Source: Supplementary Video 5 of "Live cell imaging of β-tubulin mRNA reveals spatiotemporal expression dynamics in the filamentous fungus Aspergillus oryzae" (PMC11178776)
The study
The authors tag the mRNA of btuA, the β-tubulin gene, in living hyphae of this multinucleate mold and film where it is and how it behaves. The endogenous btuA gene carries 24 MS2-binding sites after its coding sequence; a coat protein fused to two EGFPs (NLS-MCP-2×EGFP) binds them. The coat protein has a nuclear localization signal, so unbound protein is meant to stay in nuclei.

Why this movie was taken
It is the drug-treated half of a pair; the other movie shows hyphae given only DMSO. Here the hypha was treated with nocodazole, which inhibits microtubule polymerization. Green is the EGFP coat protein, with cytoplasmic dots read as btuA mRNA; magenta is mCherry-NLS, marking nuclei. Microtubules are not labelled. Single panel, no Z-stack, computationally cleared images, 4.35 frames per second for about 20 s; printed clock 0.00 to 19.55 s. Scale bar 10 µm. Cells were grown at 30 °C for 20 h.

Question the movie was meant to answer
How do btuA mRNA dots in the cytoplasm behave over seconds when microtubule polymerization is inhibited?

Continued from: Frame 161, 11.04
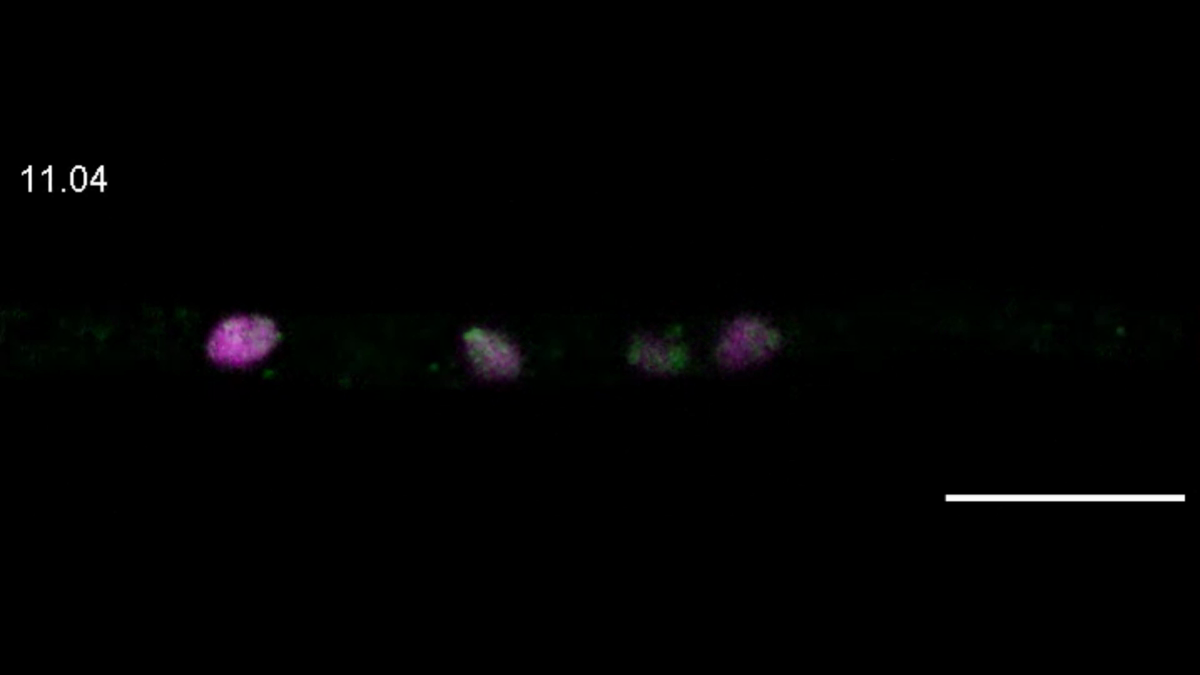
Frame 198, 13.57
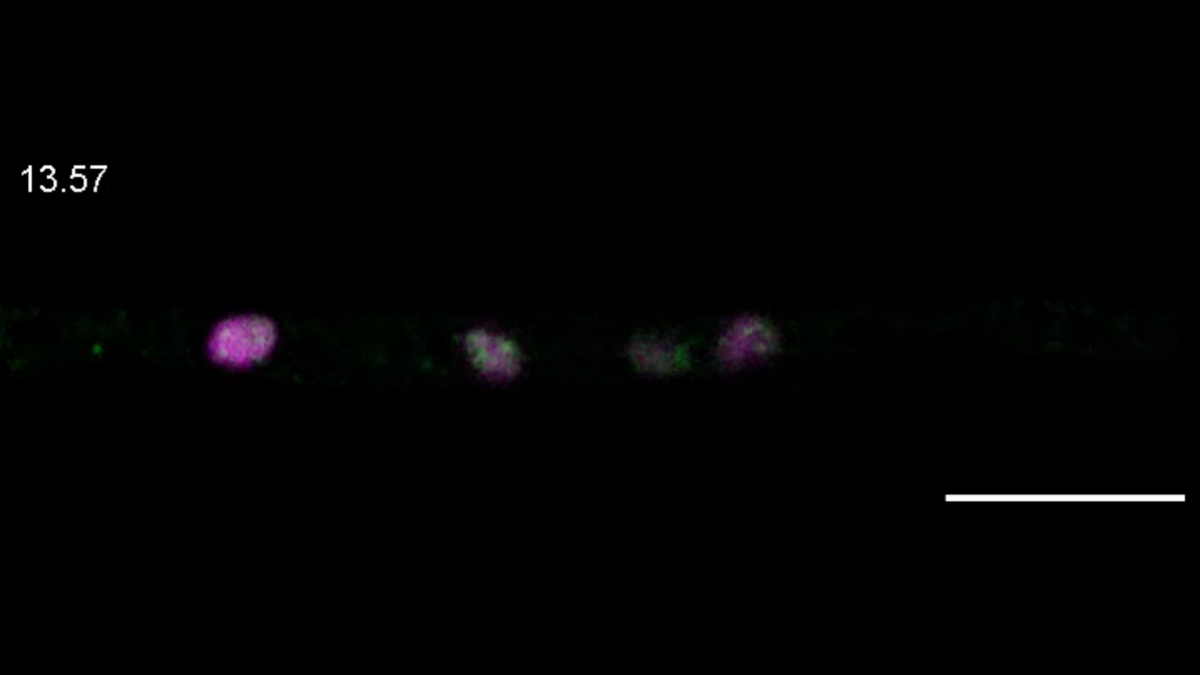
BtuA RNA now shows most clearly around the fourth nucleus. A dot leaves the third nucleus's side at 11.96, moves about 1.2 µm obliquely in 0.46 s, and stands beside the fourth nucleus by 12.42, then mostly stays within about 0.6 µm. Free diffusion at 0.1 µm²/s would typically give 0.4 µm, so a brief directed move is possible, if it is one mRNA. Within the fourth nucleus's outline a compact coat-protein spot stands out, strongest at 12.42 and 13.34. It may be nascent or unexported btuA RNA, or a cytoplasmic mRNA lying over the nucleus.

Elsewhere motion is short and reversing, so the slow transport raised in the last note finds little support. The particle beside the second nucleus continues its drift only until 11.73, then wavers within about 0.5 µm; its partner by the first nucleus is lost after 11.04, probably from focus. Beyond the first nucleus, an mRNA hops about 0.7 µm, mostly across the hypha, from 11.73, then steps back to end 0.4 µm from where it began. A second lies about 0.6 µm from it at 12.65 but does not stay, so a stable shared complex is unlikely.

The distant particle moves about 0.7 µm away from the fourth nucleus by 11.73 before being lost; diffusion could explain that. The nuclei hold still, again arguing against bulk flow.

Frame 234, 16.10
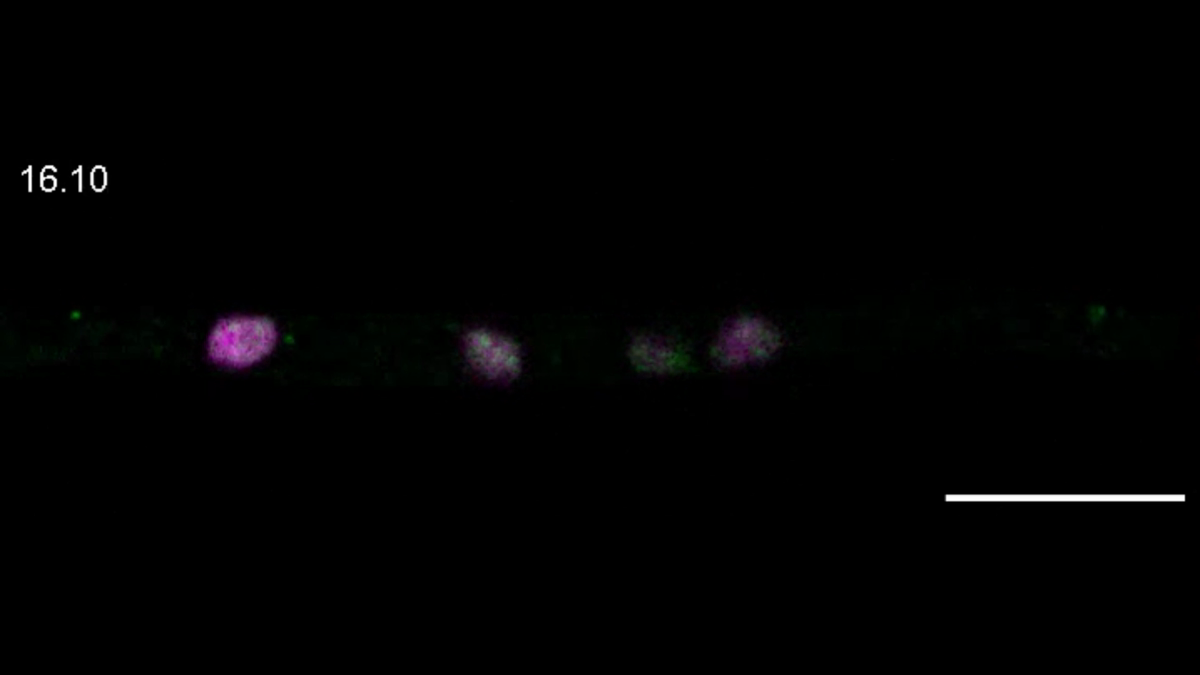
One btuA mRNA particle seems to make the largest excursion so far in the drug-treated cytoplasm, but obliquely across the hypha rather than along it. Beyond the first nucleus, it lingers within about 0.3 µm until 14.26, and a dot stands about 1.6 µm away near the opposite edge by 15.18, with most of the shift in two steps by 14.95. It then stays within about 0.5 µm. Free diffusion at 0.1 µm²/s would typically give 0.6 µm in those 0.92 s. Transient release into faster diffusion or a brief motor run is possible, but a faint neighbour that persists near the starting place at 14.72 leaves its identity uncertain.

Others remain local. One between the first two nuclei stays within about 0.7 µm from 14.26 to 15.64. Two lie beside the second nucleus: one holds within about 0.4 µm from 14.26 to 15.41, while the other steps about 0.9 µm from the nucleus and back. The dot beside the fourth nucleus stays within about 0.6 µm until 14.72, then overlaps that nucleus's margin. The dot beside the first nucleus at 16.10 may be a different mRNA, so it shows no clear run. A distant mRNA moves toward the fourth nucleus by 14.72; two dots coexist there at 14.03 and 14.95, so its apparent return may be another mRNA. Unmoving nuclei argue against bulk flow.

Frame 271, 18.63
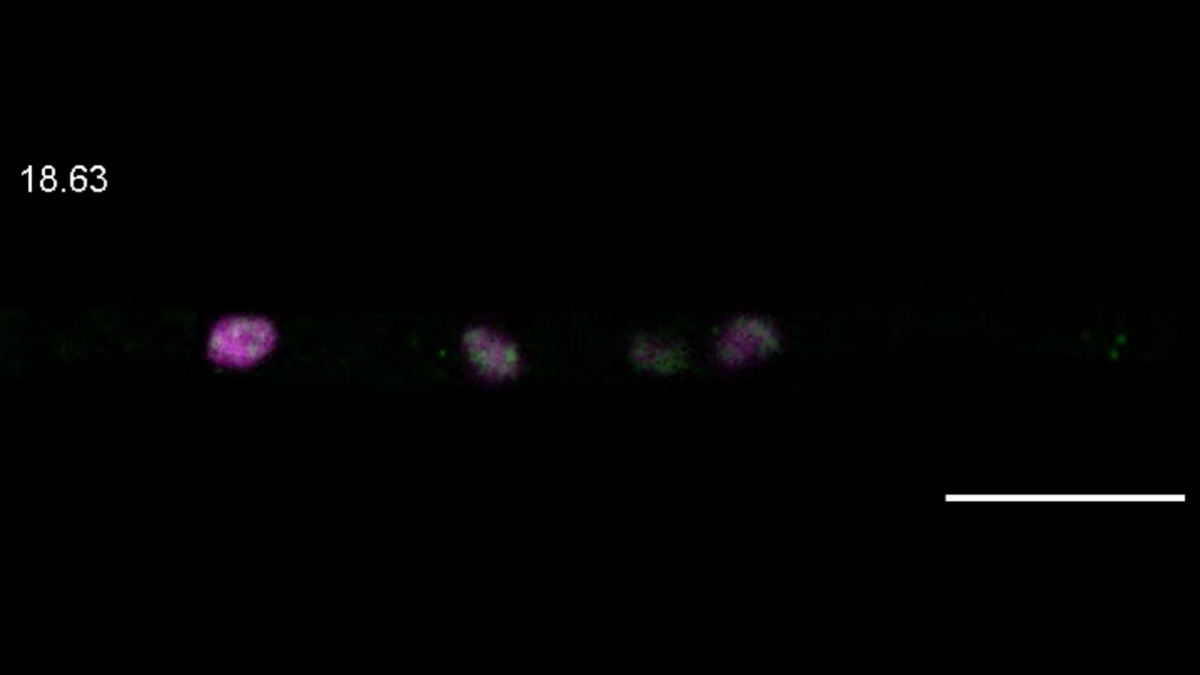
Two btuA mRNA particles far beyond the fourth nucleus now move as neighbours, the clearest hint of shared motion since the early surge. Both are visible from 16.79 and stay roughly 0.6–1.0 µm apart until 18.63. Both shift away from the fourth nucleus and across the hypha, by about 1.2 µm for the one that starts nearer the cell edge and 0.8 µm for the other. The first covers most of its path by 17.25, then slows; the second makes its main step only at 17.94–18.17. Because their spacing changes and their steps are not synchronized, a rigid shared complex is unlikely. Local cytoplasmic flow or a shared flexible compartment is possible, but both displacements also fit free diffusion at 0.1 µm²/s.

Beyond the first nucleus, the particle near the opposite edge stays within about 0.7 µm until 17.48, edging inward and back, then is lost, probably from focus. It has not continued as a run. The mRNA beside the second nucleus from 18.40 has no traceable origin. Inside that nucleus, the strongest coat-protein spot now lies at the edge facing the third nucleus from 17.02, opposite the earlier one, so a single fixed RNA site looks less likely. Still nuclei rule out a slide of the whole hypha, though not small local flows.

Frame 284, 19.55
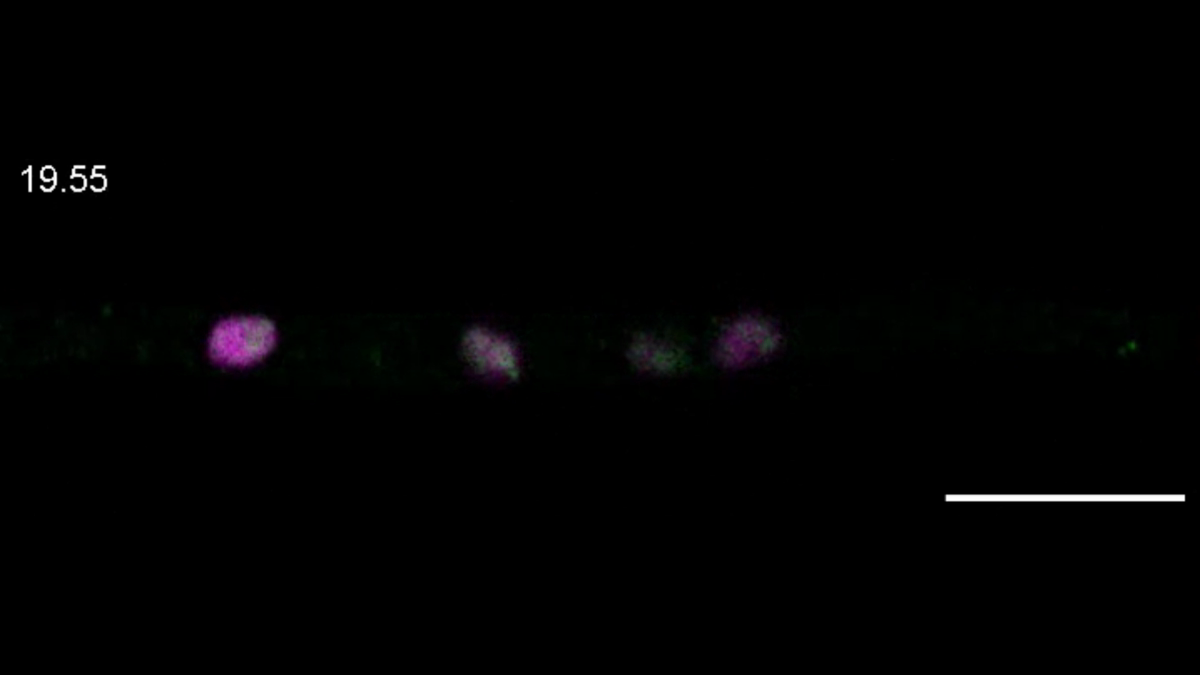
BtuA mRNA particles end the movie still moving locally, and the distant pair no longer supports shared flow. The brighter one steps about 0.4 µm farther from the fourth nucleus by 18.86, then stays within about 0.2 µm. Its partner drops out or becomes too faint to follow, and a dot only about 0.4 µm away from 19.32 may be its return or another mRNA. So brief co-confinement is possible, but joining is not shown.

The second nucleus's neighbour stays within about 0.1 µm until 19.09, then is lost. Free diffusion at 0.1 µm²/s would give 0.4 µm, suggesting a brief tether. A faint mRNA near the cell edge beyond the first nucleus appears at 19.32 without a traceable origin.

Across 20 s, no clear sustained lengthwise run appears, which suits local diffusion with intermittent confinement. Whether nocodazole causes this needs the DMSO movie; unlabelled microtubules and single-plane losses leave short runs possible.

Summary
In this multinucleate hypha, nuclei can transcribe btuA, and exported mRNA supplies β-tubulin for microtubules. Those polymers can serve as motor tracks, which nocodazole should remove. Coat protein that is not bound to mRNA is imported into nuclei, leaving sparse cytoplasmic dots as probable btuA mRNA.

From the start these particles moved, mostly in short, reversing steps. At the cell edge by the first nucleus, one stayed within about 0.4 µm from 0.69 to 3.45, if it was one mRNA. Another held between that nucleus and the cell edge from 6.21 to 9.20, then crept lengthwise until 11.04. Three larger shifts stood out: 1.3 µm along the hypha past the second nucleus (4.60–5.29), 1.2 µm obliquely from the third nucleus to the fourth (11.96–12.42), and a possible 1.6 µm oblique crossing beyond the first (14.26–15.18). None was seen to continue. Two distant particles moved as neighbours from 16.79 but not in step. The four nuclei held position throughout, so the hypha did not slide. Diffusion with intermittent tethering or caging explains most of this.

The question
The movie answers partly. With nocodazole, btuA mRNA dots remain mobile but mostly local. A typical step is about 0.2 µm per 0.23 s, close to diffusion at 0.1 µm²/s, with lingering within 0.2–0.5 µm for up to about 3 s, occasional shifts of 1–1.7 µm and no long sustained lengthwise run. The best evidence is 0.69–3.45 and 6.21–9.20 for confinement, 11.73–13.57 for reversals, and 4.60–5.29, 11.96–12.42 and 14.26–15.18 for the exceptions. In the paired DMSO movie, typical steps are similar, but one dot runs about 8.5 µm along the hypha at about 1.8 µm/s. Its absence here fits loss of microtubule tracks. It is not proof: the DMSO movie gives about three times as much tracked time and includes a hyphal tip, and microtubules are unlabelled. Short runs on surviving microtubules remain possible because dots leave the single focal plane, and identities across gaps are uncertain. Coat-protein signal also fades by about a third to a half in the nuclei, probably by bleaching, so late losses need not mean mRNA decay.

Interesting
First, mRNAs switch between lingering and stepping, as at 4.60–5.29. This could reflect caging by organelles or ribosomes, brief tethering to membrane or actin, or rare use of leftover microtubules. Confidence is moderate, since slow particles stay in focus longest. Fast volumetric tracking with labelled microtubules, with and without latrunculin or puromycin, would test it.

Second, compact coat-protein spots appear within nuclear outlines. The second nucleus shows one at one edge through much of the movie until about 11.5, and its strongest spot lies at the opposite edge from 17.02; the fourth nucleus shows one strongest at 12.42–13.34. These may be nascent or unexported btuA RNA, or cytoplasmic mRNAs lying over the nucleus. Confidence is low to moderate. Intron smFISH for btuA, or transcription inhibition, would test it.

Third, coat protein recurs on the third nucleus's side facing the fourth (0.00, 5.98, 13.57), and a dot shifts along that nucleus's margin at 8.51–9.43. This could be RNA at or beside that nucleus, or an uneven focal section. Confidence is low. A nuclear-envelope marker with Z-stacks, and a strain lacking MS2 sites, would separate these.

